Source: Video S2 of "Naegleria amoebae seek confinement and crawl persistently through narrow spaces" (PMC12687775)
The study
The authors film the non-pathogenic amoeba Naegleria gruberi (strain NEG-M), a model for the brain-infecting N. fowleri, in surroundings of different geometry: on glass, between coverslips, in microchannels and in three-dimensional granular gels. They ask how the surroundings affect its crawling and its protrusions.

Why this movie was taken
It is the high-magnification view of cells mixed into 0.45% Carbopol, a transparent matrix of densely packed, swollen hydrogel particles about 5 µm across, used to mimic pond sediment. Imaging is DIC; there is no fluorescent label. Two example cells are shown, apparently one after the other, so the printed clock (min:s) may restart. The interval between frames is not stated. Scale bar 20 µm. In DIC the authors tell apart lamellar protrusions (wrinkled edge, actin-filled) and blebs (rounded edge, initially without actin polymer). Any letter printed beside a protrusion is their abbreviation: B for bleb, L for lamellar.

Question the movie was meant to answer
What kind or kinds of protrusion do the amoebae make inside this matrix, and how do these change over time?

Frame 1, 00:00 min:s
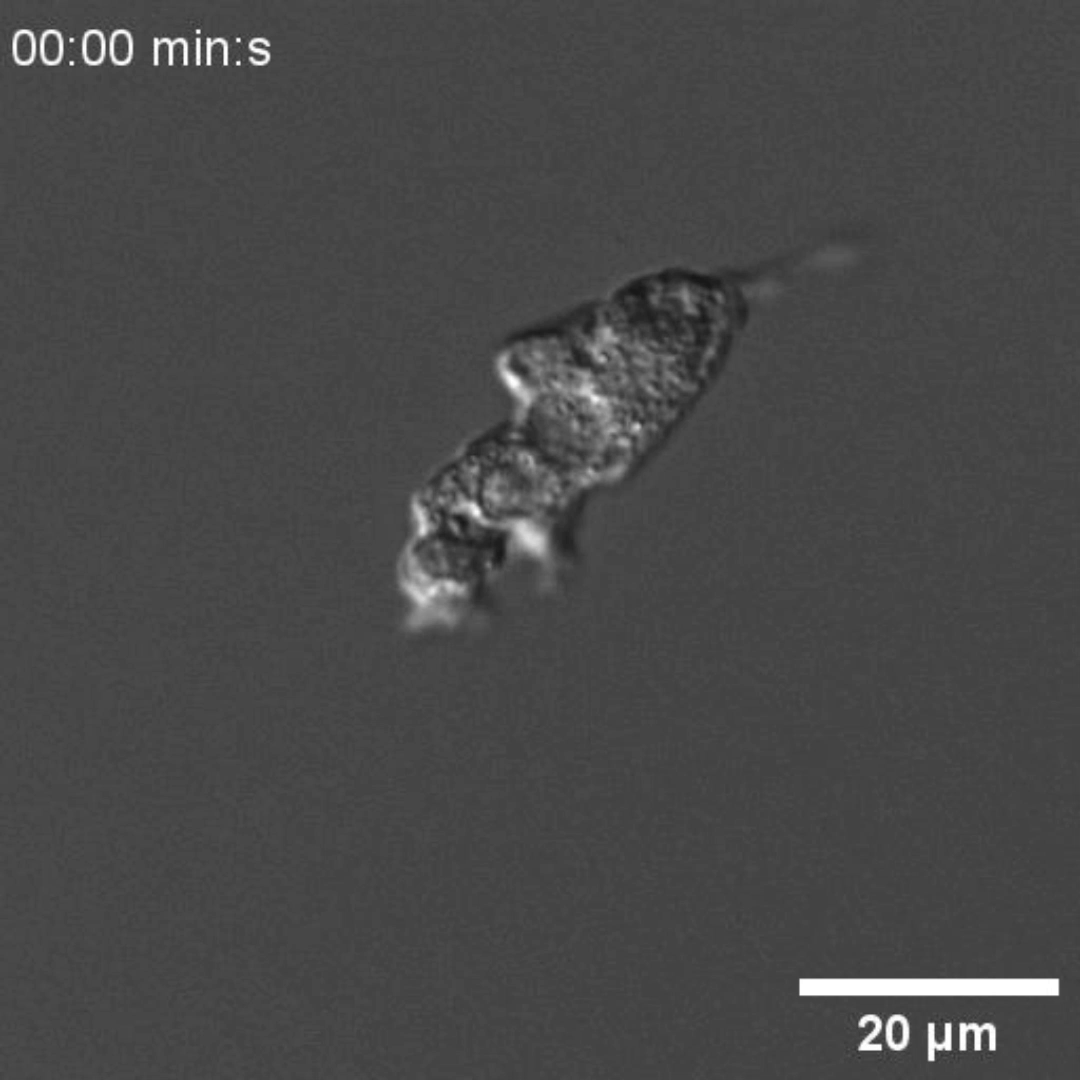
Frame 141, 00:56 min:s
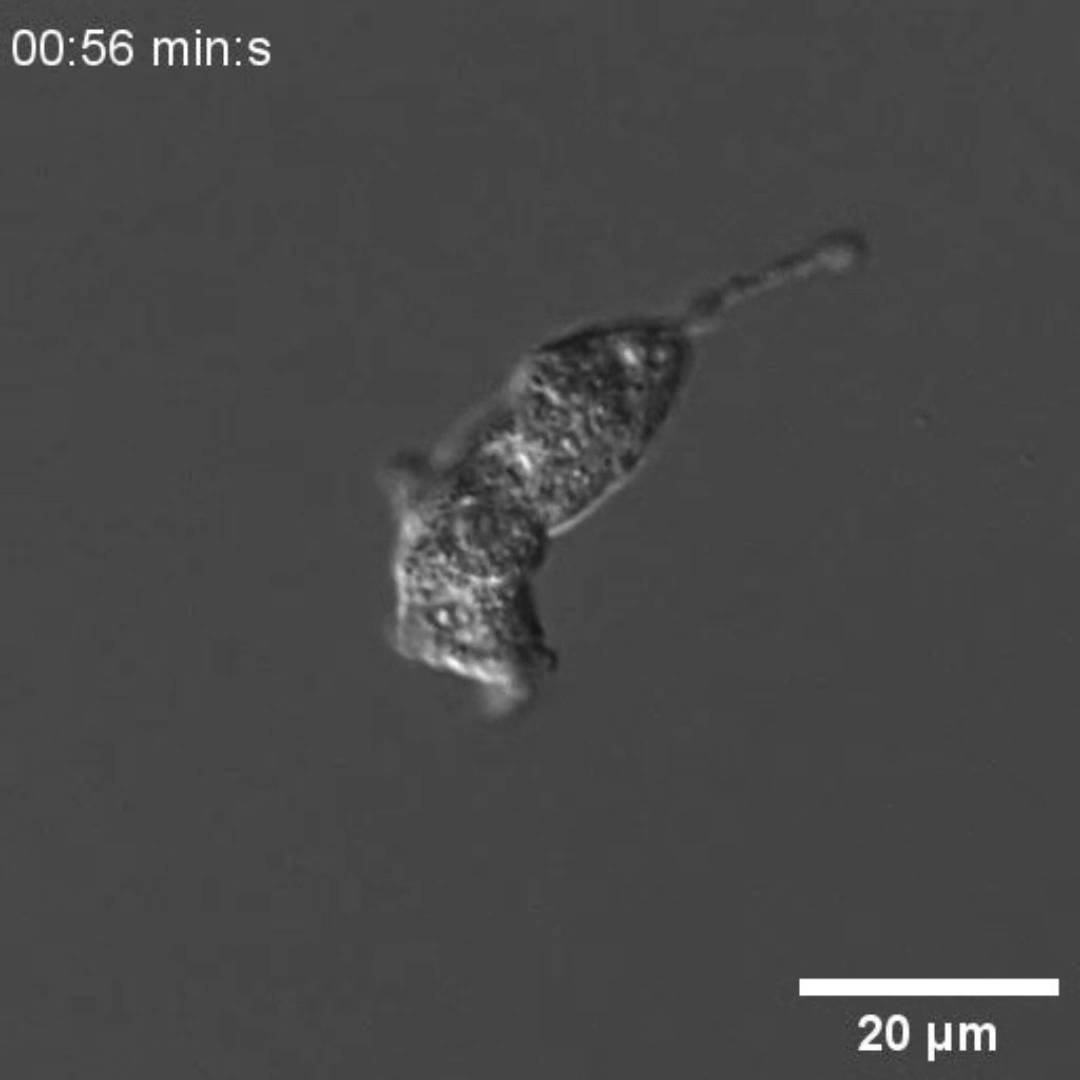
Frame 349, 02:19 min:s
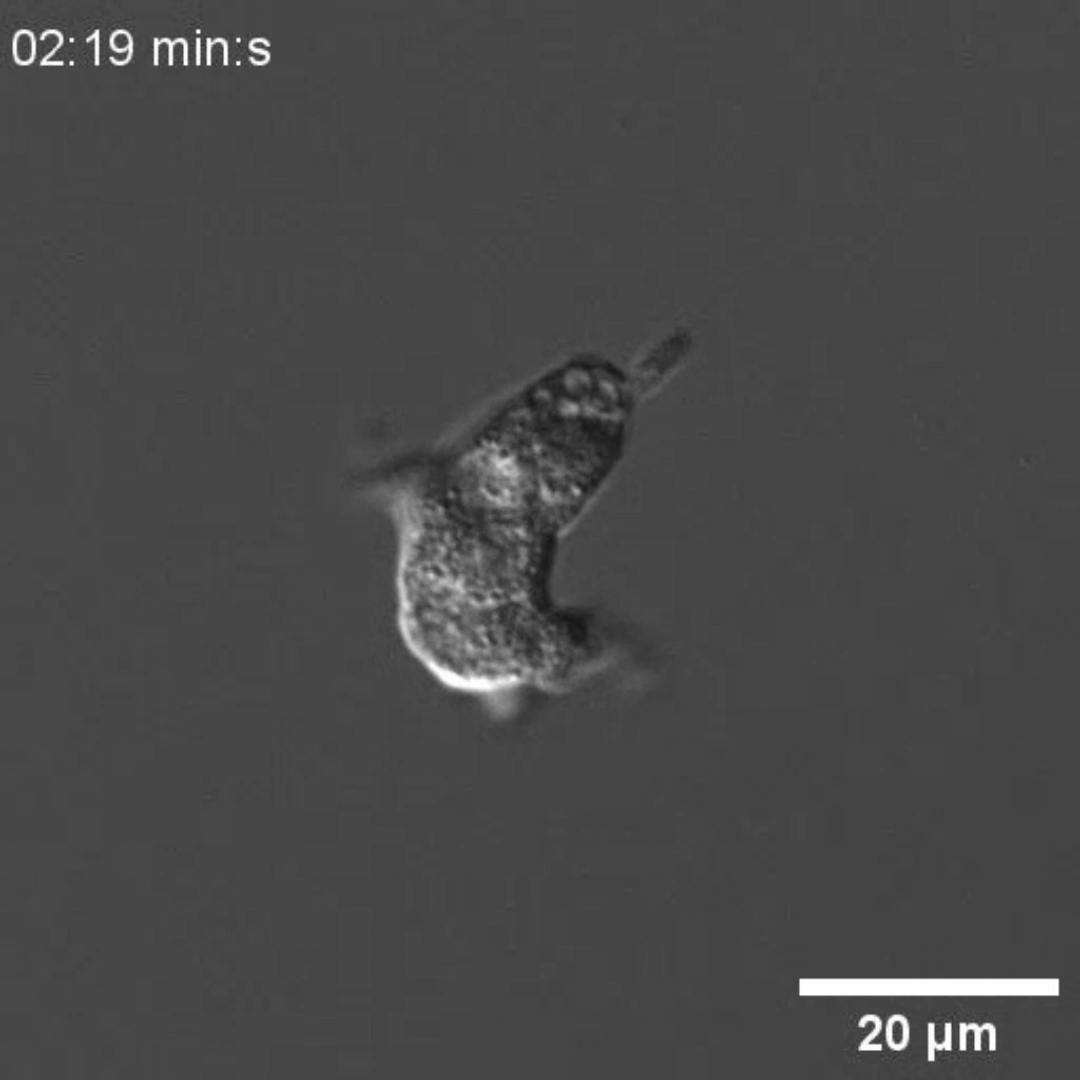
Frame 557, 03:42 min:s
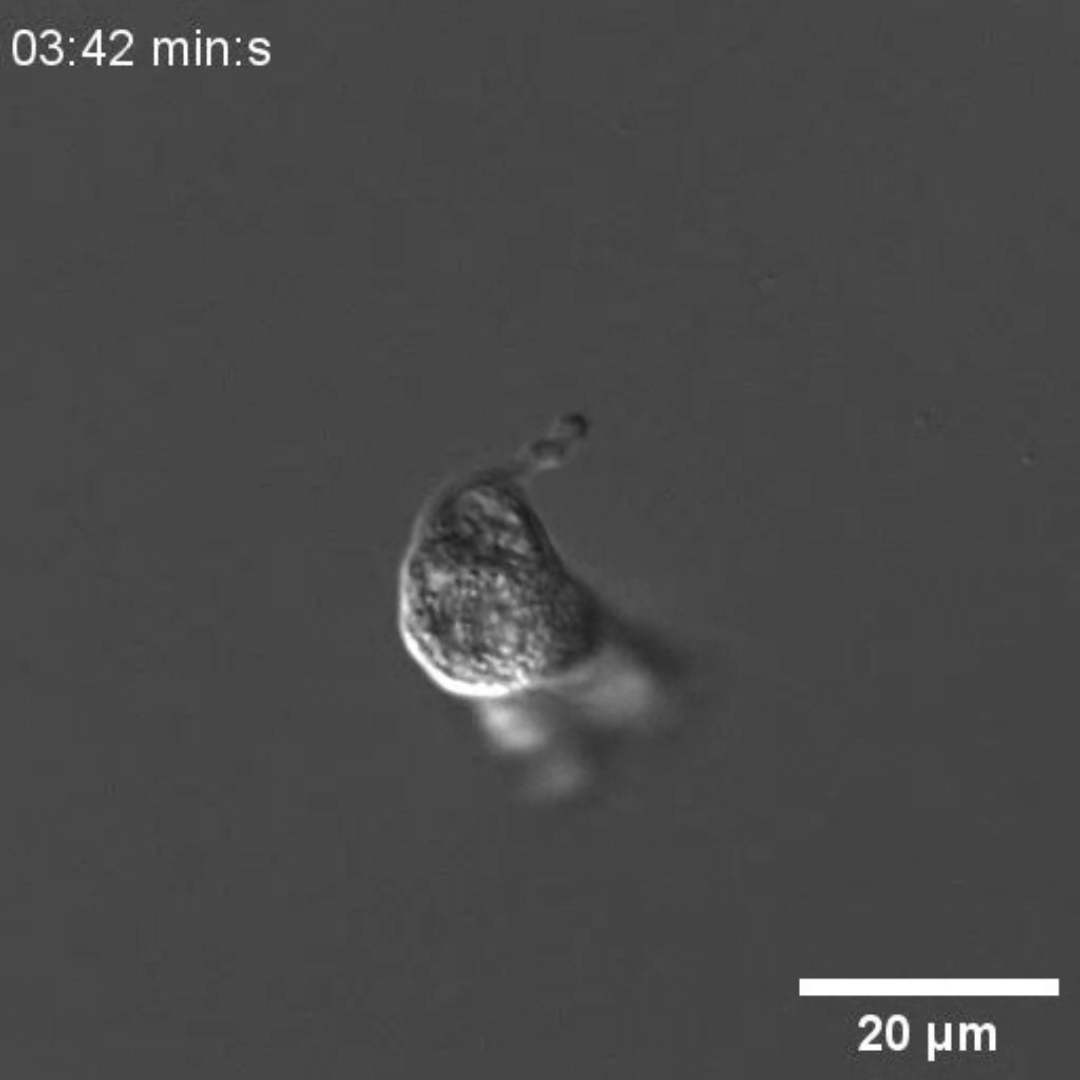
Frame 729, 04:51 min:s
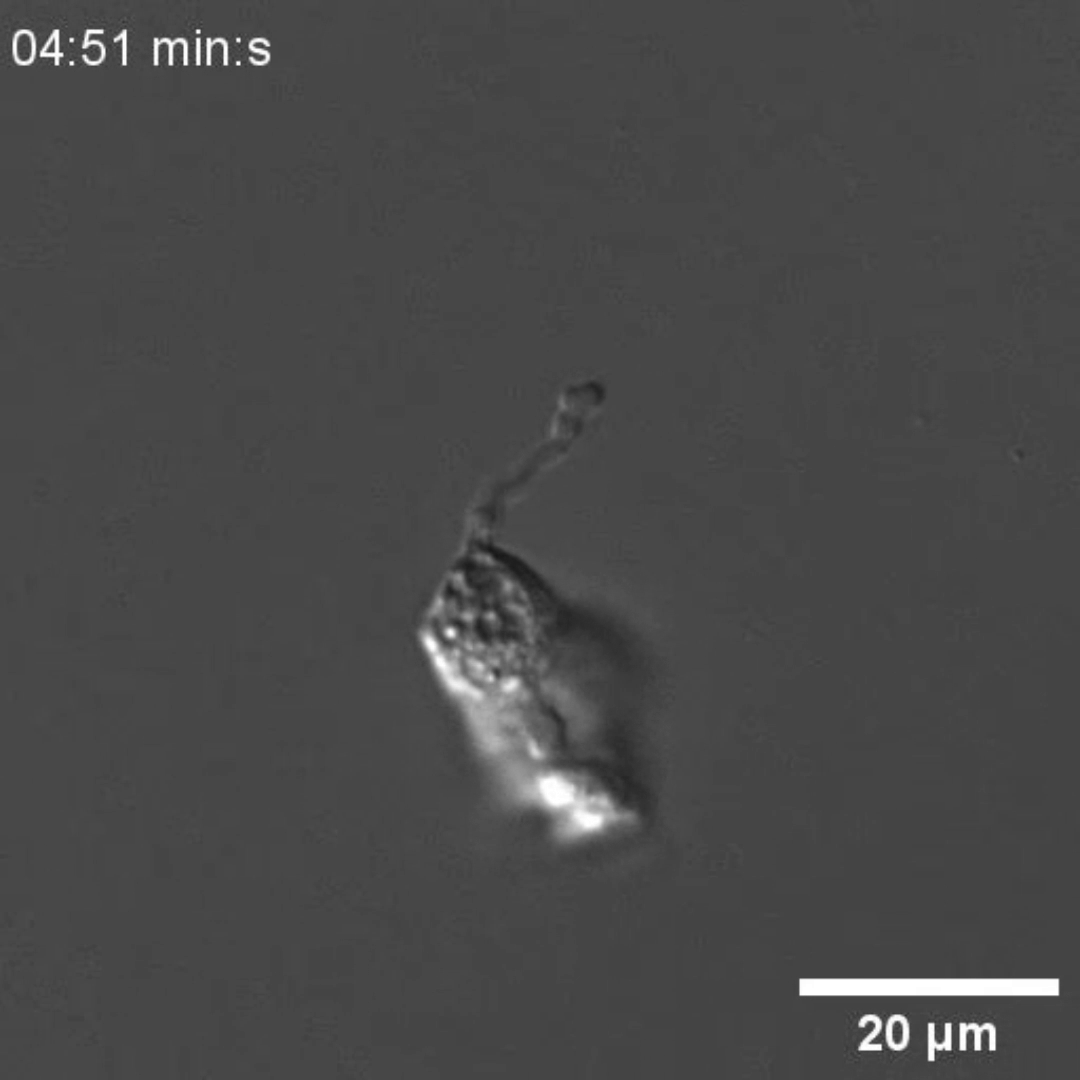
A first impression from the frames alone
A small out-of-plane protrusion sits nearly still for about two minutes, then becomes part of the chosen route. Frames: a small blurred lobe is already under the front rim at 00:56. It stays within about 1 µm of the same place through 02:48 while in-plane projections grow and shrink. It lengthens from about 03:07–03:25, and by 04:21 the body is draining along this side. Inference: the cell may keep a stalled pioneer in a gel pore and later reactivate it, instead of making a new front. Protrusion age or pore access, not just the newest edge, could then bias the route. A different lobe replacing it at the same blurred place cannot be excluded.

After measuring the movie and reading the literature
A paused probe later becomes the way forward
In one amoeba moving through a transparent gel, a tiny out-of-focus bump sat almost still for about two and a quarter minutes and then, within a few seconds, began to grow at the same spot and became part of the way the body went, although two other long-lived bumps on the same cell were not followed.

What decides between a paused probe and a new one, imaging in depth, is missing here, and so is a survey of many probes. The count that can be made (four long-lived projections of one cell) does not favour old probes: one restarted into the route, one joined it, two were not followed.

The observation itself is real. An amoeba in packed gel sends out several probes before moving its body. Under the first cell's front a small blurred lobe appears at about 0:42 and reaches its full projected length by 0:48. For 137 s its tip stays within 1.24 um and its centre within 0.84 um sideways, while an upper-left projection grows and is withdrawn and a right-hand one lengthens. It is faint near frame 172 and changes from a round spot to a smaller, sharper wedge, so 'still' applies to position, not form.

At about 3:05 it restarts. The blurred area grows from 2 to 10 um2 in about 12 s, and lobes then appear beyond it and the body follows. An added test shows that 98-100% of the old lobe's outline is kept through the restart, so it was not withdrawn first; the added signal lies 0.3-1.1 um to one side of the lobe's centre. A fixed speck does not move at that moment. The file refreshes every 15 frames, so each onset is known only to about 6 s.

Best reading (inference, about 60%): a held-up probe persisted and advanced again. A new protrusion beside or under it remains possible (about 30%), since the sharper wedge is replaced by a round, blurred bulge; growth along the viewing axis is a further option. That a pore held it, that the advance is a bleb, and why the cell went this way are untested. The right lobe becomes joined to the route as well.

Against any preference for old probes, the same cell later keeps a right-hand stub for about 130 s and then leaves by a lobe some 45 s younger. The other movie shows short clips on glass and cannot test this.

The paper's only figure of this experiment, Fig. 4A, shows the cell at 3:00 without marking the lobe; text and supplement report mixed protrusions and probing, not fates of single probes. The nearest known result is pseudopod position memory, lasting under a minute; winner and loser probes and shape-dependent bleb sites are also known. What is left is one longer-lived example in a new organism and setting.

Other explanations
(1) A separate new protrusion at the same projected place, beside or under the stub: about 30%. For: shape and sharpness change at 463-466, 0.3-1.1 um offset, no z data. Against: the old lobe was present to the last frame before and its outline is kept. (2) The stub was growing along the optical axis and only its projection was still; the restart is a turn into view: about 10% alone. For: it changes sharpness. Against: nothing decisive. (3) Codec, stage or focus artefact explains everything: under 2%. The codec affects step timing only; no stage or focus jump seen at 466. (4) Not exclusive of the above: the route was set by body pressure, nucleus or a larger gap. The right lobe (from about frame 142-184) reached further out than the stub in projection and blurred cytoplasm joins both by 604-679, so the route may be both lobes together.

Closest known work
Nearest opened: PMC7877599 (passages). Dictyostelium, neutrophils, stem cells and a chytrid tend to make a new pseudopod where an earlier one was; this position memory holds about 28 s then decays with half-time about 13 s; a polarity memory lasts about 2 min. Same: re-use of a site. Different: pseudopods that stop and re-form, far shorter than 137 s, no visible stub kept in a gel. Left as new: one example of a visible stub lasting 137 s and then lengthening, in Naegleria. PMC7465517 (opened): review of the same. PMC7265309 (opened): dendritic cells extend several protrusions, keep a winner and retract losers according to MTOC passage; no long pause and restart in what I read. PMC5614560 (opened): 3D neutrophil pseudopods in collagen and turning. PMC5532237 (opened): Dictyostelium blebs start in concave regions shaped by earlier protrusions, so a bleb beside a stub is expected from shape. PMC7007555, PMC12307229 (abstracts only, not opened): load-induced blebbing; leukocytes and pores.

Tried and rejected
Jumps at frames 466, 541-544 and 601 as exact eruption times or speeds: rejected, codec rhythm of 15 frames leaves about 6 s uncertainty. Refocus or stage jump at 466: not supported. Withdrawal of the old lobe before the restart: not seen, 98-100% of its outline kept, though overlap by a new bulge is not excluded. 'Oldest protrusion wins': at the first choice the lobe is the oldest of three (about frame 104 vs 121-130 and 142), the second choice goes the other way. Automated label scan gave mostly false hits on bright cell edges. Two of four background points were too faint for the drift test.

